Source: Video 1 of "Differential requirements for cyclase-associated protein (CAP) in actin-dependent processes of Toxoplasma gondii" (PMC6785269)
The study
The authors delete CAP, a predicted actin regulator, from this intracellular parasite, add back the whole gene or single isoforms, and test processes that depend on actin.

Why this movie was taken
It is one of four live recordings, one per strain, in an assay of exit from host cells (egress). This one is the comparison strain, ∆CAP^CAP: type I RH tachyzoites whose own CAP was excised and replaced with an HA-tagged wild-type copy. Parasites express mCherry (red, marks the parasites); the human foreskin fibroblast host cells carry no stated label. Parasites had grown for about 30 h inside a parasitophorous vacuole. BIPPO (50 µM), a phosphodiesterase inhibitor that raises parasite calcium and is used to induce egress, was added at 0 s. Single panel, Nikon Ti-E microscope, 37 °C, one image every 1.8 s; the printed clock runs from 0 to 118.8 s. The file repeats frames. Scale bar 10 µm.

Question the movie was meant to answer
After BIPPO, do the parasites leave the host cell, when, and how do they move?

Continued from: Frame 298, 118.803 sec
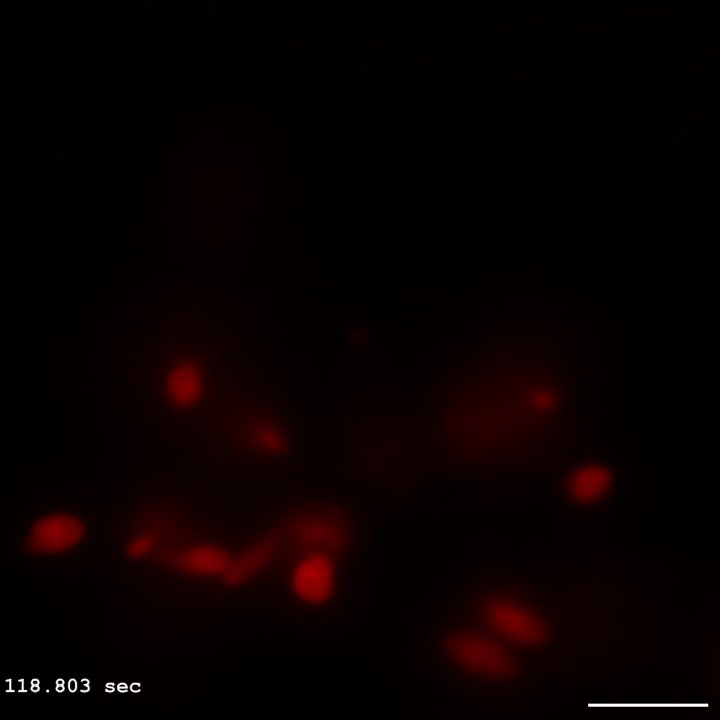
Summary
*Toxoplasma* tachyzoites leave by turning a calcium signal into secretion and actomyosin-driven gliding; this chain is known from other work, and the mCherry here reports only where the parasites are. At 0 s the upper rosette and the two-lobed lower group are compact. The upper rosette starts loosening by about 11 s, sheds its first parasite by 18–20 s and has opened outward by 23.4 s, leaving a small dim remnant, probably the residual body. The lower group pushes out its first tip at about 25–27 s, then releases parasites singly; its last packed pair separates at about 72–75 s and the final cell glides off after about 90 s. Leading cells peak near 2 µm/s, close to the maximum reported for tachyzoites gliding in a gel (PMC3906025). Several others develop waists that stay nearly fixed while the body passes through, consistent with squeezing through tight openings in a vacuole or host membrane. By 84.6 s the parasites are scattered. Some glide intermittently, one still at about 0.3 µm/s at 118.8 s, but most remaining in focus are nearly still.

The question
The movie answers this partly. It clearly shows when parasites disperse and how they move: both groups are intact at 0 s, the upper is breaking up at 23.4 s, the lower is breaking up by 37.8 s, and nearly all are scattered by 84.6 s. Movement is mostly outward along the cell's long axis, with slow threading, bursts of gliding, then stalling. Dispersal beyond a rosette diameter makes host exit likely, at least for the farthest cells. However, neither the vacuole nor the host membrane is visible, so the time each parasite crosses either is unproven. In the paper's single ∆CAP recording, the main vacuole is not a rosette, first stirs at about 40 s and sends parasites out at about 60 s. That fits slower egress without CAP, but start times also differ widely between neighbouring vacuoles, so one recording per strain cannot measure CAP's contribution.

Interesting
1. Neighbouring groups given the same drug start about 15 s apart. Vacuoles may differ in calcium threshold, division stage or drug access. The delay is clear here, and neighbouring vacuoles are also out of step in the recordings of the other strains, but its cause is a guess. A calcium sensor plus a division-stage marker across many vacuoles would test it.

2. Waists stay fixed as bodies pass, and one parasite forms a second waist after its first (from about 50 to 63 s). This could mean successive vacuole and host barriers. I am fairly confident of constriction, but not of which membrane; defocus, overlap or a bent cell may mimic some cases, and one notch later opened out as a bend. Labelling both membranes and imaging quickly in three dimensions would tell.

3. The dim remnant stays near the upper rosette's former centre from 23.4 to 118.8 s, and fainter specks stay where the lower group's lobes parted. In other work, calcium-triggered egress collapses the actin network before parasites leave, and the residual body stays intact and is left behind (PMC5375643). The upper remnant's persistence is clear; its identity, and that of the specks, is only probable. An actin chromobody or residual-body marker, with photobleaching before BIPPO, would test identity and when the connections break.

